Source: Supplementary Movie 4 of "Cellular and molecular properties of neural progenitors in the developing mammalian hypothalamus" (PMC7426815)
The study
The authors look for the progenitor cells of the embryonic mouse and human hypothalamus, using dye labelling, live imaging of brain slices, lineage tracing and single-cell RNA sequencing. They describe radial glial cells at the third ventricle (hRG) and radial glia-like cells in the mantle zone (hmRG), which have a basal process reaching towards the pial surface but no apical process.

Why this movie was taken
It is one of two movies following single hmRG cells in living slices. The slice, 300 µm thick, is probably from an E12.5 mouse; the file does not name the species, and the paired movie is probably human (GW7). No mutation or drug is mentioned. Cells are sparsely labelled with a CMV-GFP adenovirus (green, fills the cell). Frames are maximum-intensity projections from a confocal microscope. The paper gives 15–30 min between frames; the printed clock (h:min) runs from 00:00 to 09:00 over 37 frames, so about 15 min. One panel, no visible scale bar; the orientation is not labelled.

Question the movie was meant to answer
What do the cell body and process of an hmRG cell do over several hours?

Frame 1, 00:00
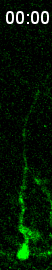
The cell here is an hmRG cell, a progenitor that has left the third-ventricle lining and sits in the hypothalamic mantle. Ventricular radial glia span the wall between an apical endfoot at the ventricle and a basal fibre toward the pia; hmRG cells keep only the basal fibre. In the cortex, similarly shaped outer radial glia divide away from the ventricle, often after the soma jumps along its fibre (mitotic somal translocation, driven by actomyosin), and neurons migrate along radial fibres. Whether this hypothalamic cell moves its soma, divides, or remodels its fibre is what the recording can test.

At the start the cell has a compact soma that tapers into one long, slender process many soma lengths long, presumably the basal fibre, since orientation is unmarked. GFP fills the cytoplasm, so the fibre's fading with distance reflects thinning volume, although its far end may also leave the imaged depth. Irregular swellings along the nearer fibre probably hold cytoplasm or organelles. A diffuse lobe beside its base could be a side protrusion or a neighbour overlapping in projection. No process emerges opposite the fibre, as expected for hmRG, though little tissue is shown there. The soma is not clearly rounded for mitosis, and GFP cannot reveal cell-cycle stage.

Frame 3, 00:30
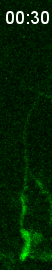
The hmRG cell appears to be shifting its cell body into the base of its fibre. The compact soma loses its bulge in steps, narrower by 00:15 and drawn out by 00:30, while the first stretch of fibre thickens until soma and fibre base form one elongated, slightly bent column. The rear end has barely moved, so cytoplasm, and perhaps the nucleus, is being redistributed forward before the tail is pulled in. In other migrating neural cells, the nucleus is pulled by dynein on microtubules or squeezed forward by actomyosin behind it; cytoplasmic GFP cannot tell which acts here, or locate the nucleus. Some of the soma's dimming could be a change in focus or display contrast, but that alone would not widen the fibre base.

The rest of the fibre keeps its course, consistent with a stable track. The side lobe now looks separate and fainter, favouring an overlapping neighbour, although a withdrawn protrusion remains possible. The cell has not rounded up, so there is no sign of mitosis.

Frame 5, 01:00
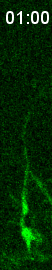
The hmRG cell makes its first soma advance, by about one soma length. Until 00:30 the bulk of the cell body still lies at the rear; by 00:45 it sits at the fibre end of the earlier column, while the rear narrows to a faint thread. By 01:00 a compact, angular soma trails only this thin tail, and the rear stretch has gone from about half of the cell's signal at 00:00 to about an eighth. The leading edge has hardly moved, because the fibre base ahead had already widened to receive the soma. Actomyosin contraction at the rear could drive this, but GFP cannot show that.

Ahead of the soma, uneven swellings along the fibre gather into one spindle-shaped dilation, joined to the soma by a narrower neck. In migrating neurons, a similar swelling holds the centrosome and Golgi before the nucleus follows [PMC5532600]; whether that applies here is a guess. The oblique process meeting the fibre farther out is clearer, but could be a branch or a crossing neighbour. The side lobe touches the soma again, so its identity is less settled than I suggested. The distal fibre's apparent shortening may only reflect weaker signal against noise.

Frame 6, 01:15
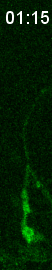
The hmRG cell finishes pulling in its tail while its soma stays put. The rear thread seen at 01:00 is now a short, blunt point, but the soma's leading edge has barely moved, so this is retraction without a jump along the fibre. Ahead of the neck, the dilation has lengthened outward into a column, so cytoplasm is probably still moving into the proximal fibre, though how much came from the soma cannot be measured as overall brightness also changed.

The soma now has a dim centre inside a brighter rim. This could be a nucleus holding less GFP than the cytoplasm, which would place the nucleus in the soma rather than in the dilation, but a vacuole or noise could look similar. Nothing indicates mitotic rounding.

The distal fibre is visible farther out, curving sideways, so its earlier shortening was a matter of detection, not retraction. A bead now stands out on the oblique process, perhaps a varicosity or cargo; whether that process belongs to this cell remains unclear.

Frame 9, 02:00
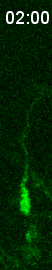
The hmRG cell now jumps its soma along the fibre, in the two-step manner seen in migrating neurons, where a swelling forms ahead and the nucleus follows. At 01:30 the soma stretches into the neck and widens it; by 01:45 soma and dilation have merged into one compact teardrop, its rear about a soma length forward. By 02:00 the rear is blunt and has advanced little more, so most of the move took one frame interval. The swelling I described from 01:00 therefore looks like preparation for this jump. Rear actomyosin contraction or dynein pulling could drive it; GFP cannot distinguish them.

The fibre ahead persists, consistent with a track. A faint patch remains where the tail was, with no visible link: shed cytoplasm, a trailing remnant, or a neighbour previously overlapped. The side lobe loses about half its signal as the soma leaves, so part of it may have gone with the cell and its identity stays open. The cell has not rounded, so mitotic translocation is possible but unproven, and the dim patch is weak evidence for a daughter.

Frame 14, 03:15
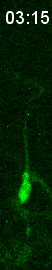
The hmRG cell changes from jumping to creeping: its soma advances only about a third of its own length in 75 minutes, against nearly a full length in one interval before. By 02:15 the neck ahead of the soma swells, and by 02:30 it has widened to form one column with the soma. The rear draws in mostly between 02:15 and 02:45, then almost stops, and by 03:15 the soma is a teardrop again. This resembles a smaller version of the earlier swell-then-follow cycle, probably using the same machinery.

The proximal fibre loses its wavy course and straightens, possibly under tension if its far part is anchored. The distal bend, when detectable, stays in place, so the soma approaches it along the fibre rather than the whole cell drifting. The oblique process also holds position as the soma nears it, which fits a branch or a crossing neighbour.

The patch left behind neither follows nor rejoins the cell. With the remains of the side lobe it fades almost to background by 03:00, leaving a small speck, so a remnant breaking down or a neighbour leaving focus is likelier than a trailing process. The soma stays elongated, about three times as long as wide, with no mitotic rounding.

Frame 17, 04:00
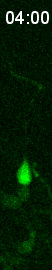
The hmRG cell rounds up and its fibre thins, which fits entry into mitosis, and it advances again at the same time. Through 03:30 the soma hardly moves; by 03:45 its rear has drawn in while its front holds and its sides bulge, so its length falls from about 2.5 to 1.7 times its width. By 04:00 front and rear have both advanced by roughly half a soma length, with no separate swelling ahead. In cortical basal radial glia, a rapid somal translocation that depends on myosin II and ROCK comes just before cytokinesis [PMC6710321]; this cell follows that pattern, though GFP cannot show the force or the chromosomes. A tapered front remains, so the rounding is incomplete or its peak fell between frames.

The fibre just ahead of the soma drops from about 15% to about 3% of the soma's brightness, while its distal bend stays in place. It has thinned rather than retracted. In human cortical radial glia the basal fibre becomes almost undetectable during M phase as its contents stream into the soma [PMC5290330]. The soma now lies beside the oblique process with a gap between them, favouring a crossing neighbour over a branch. The faint material just behind the soma could be trailing cytoplasm or the neighbouring lobe uncovered.

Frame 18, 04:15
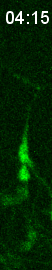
The hmRG cell is probably dividing: within 15 minutes of the rounded stage it is two unequal bodies joined at a narrow waist. The rear body is smaller than the 04:00 soma and its back edge has barely advanced, while a longer spindle, holding about 60% of the signal, now fills fibre that was almost invisible before and tapers outward toward the unchanged distal bend. The fibre had therefore thinned, not retracted. The waist is less than half as bright as either body, as expected for a closing cleavage furrow between a front daughter that keeps the fibre and a rear one that does not.

The main alternative is a large swelling ahead of the soma, like the one before an earlier jump, with the nucleus held at the waist. The preceding rounding and fibre thinning make that less likely, but no chromatin is labelled. Lasting separation would favour division; merging of the two bodies would favour translocation.

The oblique process now appears to join the spindle's rear flank, so a branch is again plausible despite the gap I noted at 04:00, though overlap in projection remains possible.

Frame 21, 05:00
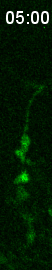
The hmRG cell's probable division goes on to separation. The waist dims stepwise, from nearly half the brightness of the bodies at 04:15 to about a quarter at 04:30, a sixth at 04:45 and close to background by 05:00, as a thinning intercellular bridge would. The rear body barely moves, so the parts separate without the soma being carried forward. They keep a steady share of the signal, roughly 55 to 45, which fits two daughters better than shedding or fragmentation. The forward part keeps the basal fibre, which re-thickens by 04:30 to about twice its earlier brightness relative to the soma and is again traceable to its unchanged bend. Human radial glia likewise thicken their thinned fibre after cytokinesis, with one daughter holding it [PMC5290330]. The rear body has no visible fibre and by 04:45 extends a short, blunt process sideways.

The forward part has itself pinched into an oval at the fibre base and a lobe with a transient side spike. This could be one irregular daughter re-extending processes, or an overlapping neighbour. A bridge too thin to see remains possible. The oblique process has faded to a stub beside the lobe, leaving its ownership unresolved.

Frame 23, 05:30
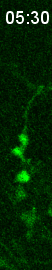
The cells derived from the hmRG cell stay in place and do not rejoin. The rear body keeps its position and remains broadened sideways: the short process is a stump at 05:15 and still a corner of the body at 05:30, so it has not yet rounded. The forward part sorts into two denser bodies, the oval at the fibre base and the side lobe, in nearly equal shares, joined by a thinning, still visible neck. The lobe keeps a tail pointing toward the rear body; a diffuse haze in that gap does not firm into a strand, so a bridge is not established.

Lasting separation still favours division, but three bodies need explaining: the forward daughter may be constricted around its nucleus, or the lobe may be an overlapping cell. Fragmentation of a dying cell is possible, although the fibre remains continuous and unbeaded. Brightening is weak evidence for condensation because the background also rises.

The basal fibre holds its course. At its bend a faint second strand becomes clearer, either a branch or a crossing fibre.

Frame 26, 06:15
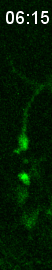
The forward daughter draws its side lobe into the soma at the fibre base, turning two bodies into one. The lobe still abuts the oval as a dense mass at 05:45, with its rearward tail largely gone. By 06:00 it has shrunk sharply, and by 06:15 only a small stub remains. The lobe's share falls by more than half while the oval's rises by about half, and the two together keep the same share relative to the rear body. Cytoplasm, possibly with the nucleus, has therefore drained into the oval rather than slipped out of the imaged depth. This favours one irregular daughter over the overlapping or third cell I considered.

The rear body also becomes more compact: it is still broad at 05:45 and narrows by about a quarter by 06:15 as its sideways corner is withdrawn. It remains separate and fibreless, which strengthens division into two daughters without proving it. A faint round speck between them could be a tail fragment or a midbody remnant. The forward daughter's fibre stays continuous, against wholesale fragmentation. At its bend the second strand is now traceable farther, making a fork plausible, though a crossing fibre remains possible.

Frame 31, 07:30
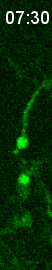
The forward daughter settles into a stationary, rounded soma while its fibre refills, and neither daughter translocates. Between 06:15 and 07:30 the fibre's brightness roughly doubles relative to the soma, from about a fifth to two fifths. This contrast is taken against the fibre's own surroundings, so the rising background does not explain it; cytoplasm probably flows back into a fibre emptied around division. After a brief irregular, wedge-shaped stage at 06:30, the soma becomes compact by 06:45 and keeps nearly the same place and size through 07:30, a pause in the swell-and-jump cycle. Rounding alone does not signal another mitosis: only about three hours have passed since the probable division, the fibre is thickening rather than thinning, and no cleavage is visible. A small swelling at the fibre's neck around 07:00 is not followed by the soma, unlike the one before the jump at 01:45.

The small rear stub persists with an intermittent link, so the lobe was not fully absorbed. The speck between the daughters also stays, compatible with a midbody remnant or debris.

The rear body stays round and separate, without an unambiguous process; the faint material beside it may be a neighbour. Its stable compactness fits a quiescent daughter or a dying one, and GFP cannot decide.

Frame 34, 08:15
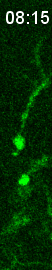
The forward daughter remains parked at the fibre base, extending the pause. Its soma becomes slightly longer and more irregular by 08:15 but does not advance, and there is no rounding or cleavage to suggest another division. The fibre just ahead of it thins to a faint neck below a small swelling, while the rest of the fibre stays bright. The soma has not entered that swelling, so it could be cargo, a local varicosity or an early preparation for movement. The small rear stub is separated by a gap from 07:45, so it may be a pinched-off fragment or be held by a tether too thin to see.

The rear body also stays put, but a broad oblique process now seems to reach it, most convincingly at 08:00. If it belongs to that cell, the daughter is regrowing a process, making quiescence or death less likely; its diffuse outline still allows an overlapping neighbour.

Beyond the forward fibre's bend, one strand replaces another. The side-running strand seen earlier fades almost to background by 08:15, while a new one, running onward from the bend in a different direction, is traceable for about two soma lengths at 07:45 and about three by 08:15. Opposite changes rule out a simple brightening of the image. The fibre may be growing a new distal branch as the old one withdraws, or a focal change may swap one crossing fibre for another.

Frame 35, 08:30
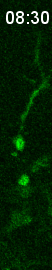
Neither daughter moves in this interval, so the pause continues. The forward soma stays at the fibre base and becomes a smoother, slightly narrower oval. With the whole image dimmer and the soma less saturated, it now shows a darker centre inside a brighter rim. That could be a nucleus with less GFP than the cytoplasm, which would place it in the soma rather than in the fibre, but noise could mimic this. The small swelling ahead is less distinct and the soma has not followed it, so it was probably not preparation for a jump.

The rear body keeps its size and place, and its mottled interior is too noisy to indicate fragmentation. A gap now separates it from the oblique process, so my suggestion of a regrowing process looks weaker; a neighbour is at least as likely, although dimming could hide a thin link.

Beyond the bend, the new strand remains visible despite the darker background and is traceable slightly farther out, so brightening alone did not create it, while the earlier side-running strand has faded to a short stub near the bend. Whether the new one is a branch or a crossing fibre is still open.

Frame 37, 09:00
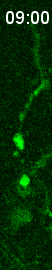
The forward daughter reshapes its soma without leaving the fibre base, so the recording ends within the pause. Its front broadens into a side bulge by 08:45, and by 09:00 the soma is a tilted wedge with a narrow rear. The front edge advances only slightly and the rear hardly moves. Cortical actomyosin activity could produce this, but the thin neck has not filled as it did before the jump at 01:45. The dark centre at 08:30 does not persist as the soma brightens and saturates, so my nuclear reading remains unsupported.

The rear body stays compact and in place. The oblique process again comes close to it without a clear junction. Beyond the bend, the new strand now reaches the basal fibre almost continuously and runs about four soma lengths or more outward, to the edge of the imaged strip. This favours a growing branch or continuation of the fibre, although a crossing fibre coming into focus would look similar.

Overall, the movie shows intermittent soma translocation along a persistent fibre, then rounding, fibre thinning and probable division into fibre-bearing and apparently fibreless daughters. Without a mitotic or fate marker, neither division nor daughter identity is proven.

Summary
An hmRG cell in the mantle uses its single long fibre, presumably basal, as a track. Its soma first advances about one length between 00:30 and 00:45, then withdraws its tail by 01:15 while the fibre ahead swells. Between 01:30 and 02:00 it enters the swelling, another advance of about one soma length. It then creeps until 03:15. At 03:45 it rounds up, from about 2.5 to 1.7 times as long as wide, and at 04:00 it moves forward half a length while the fibre ahead becomes almost invisible. In other migrating neural cells, actomyosin and dynein drive such movements; this GFP fill cannot show which acts here.

At 04:15 the cell becomes two bodies joined at a waist, which fades to near background by 05:00. They do not rejoin, so division is the likely reading. The forward body keeps the fibre, while the rear one has no clear lasting process. The forward cell draws in a side lobe by 06:15, then stays at the fibre base until 09:00, changing shape without translocating. Its fibre re-thickens after 04:15, and by 07:30 is about twice as bright relative to the soma as at 06:15. The bend stays nearly in place throughout.

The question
The movie answers the question largely. The cell body clearly moves along its fibre in bursts: compare 00:00 with 02:00, then 04:00. It then probably divides (03:45–05:00), with the fibre passing to the forward daughter, which remains attached to it at 07:30 and 09:00. The process therefore outlasts both movement and separation; it thins and refills rather than retracting.

The advance at 04:00, with rounding and followed at once by cleavage, fits mitotic somal translocation, which in cortical basal radial glia comes just before cytokinesis and depends on myosin II and ROCK [PMC6710321]. The earlier advances are not tied to mitosis. The mother was rounded but still tapered, no chromatin is labelled, and projection overlap remains possible. One cell cannot show how typical this is or what the daughters become.

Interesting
First, the soma advances repeatedly over about four hours, sometimes with a swelling ahead (01:00–01:45) and once together with rounding (03:45–04:00). Migration and pre-mitotic translocation might share machinery. I am confident of the movement, not the mechanism. Nuclear and centrosome reporters, with blebbistatin or dynein inhibition, would test this.

Second, the fibre nearly vanishes at 04:00 and returns after separation with the forward body only. Human cortical radial glia show the same thinning and re-thickening around M phase [PMC5290330]. Inheritance might bias fate, but in human cortical basal radial glia the fibre-bearing daughter stayed a progenitor in only about half of asymmetric divisions, and fibreless daughters could regrow a process [PMC11098750]. Confidence is moderate for division and inheritance and low for fate. H2B imaging followed by SOX2, neuronal and cleaved caspase-3 staining would test division, fate and death of the compact rear body.

Third, the strand beyond the bend runs in one direction until 07:45; it then fades as another, in a different direction, extends outward until 09:00. The distal fibre may branch or remodel while the soma is parked, or different crossing fibres may come into view. Confidence is low. Multicolour membrane labelling with full z-stacks would distinguish these.

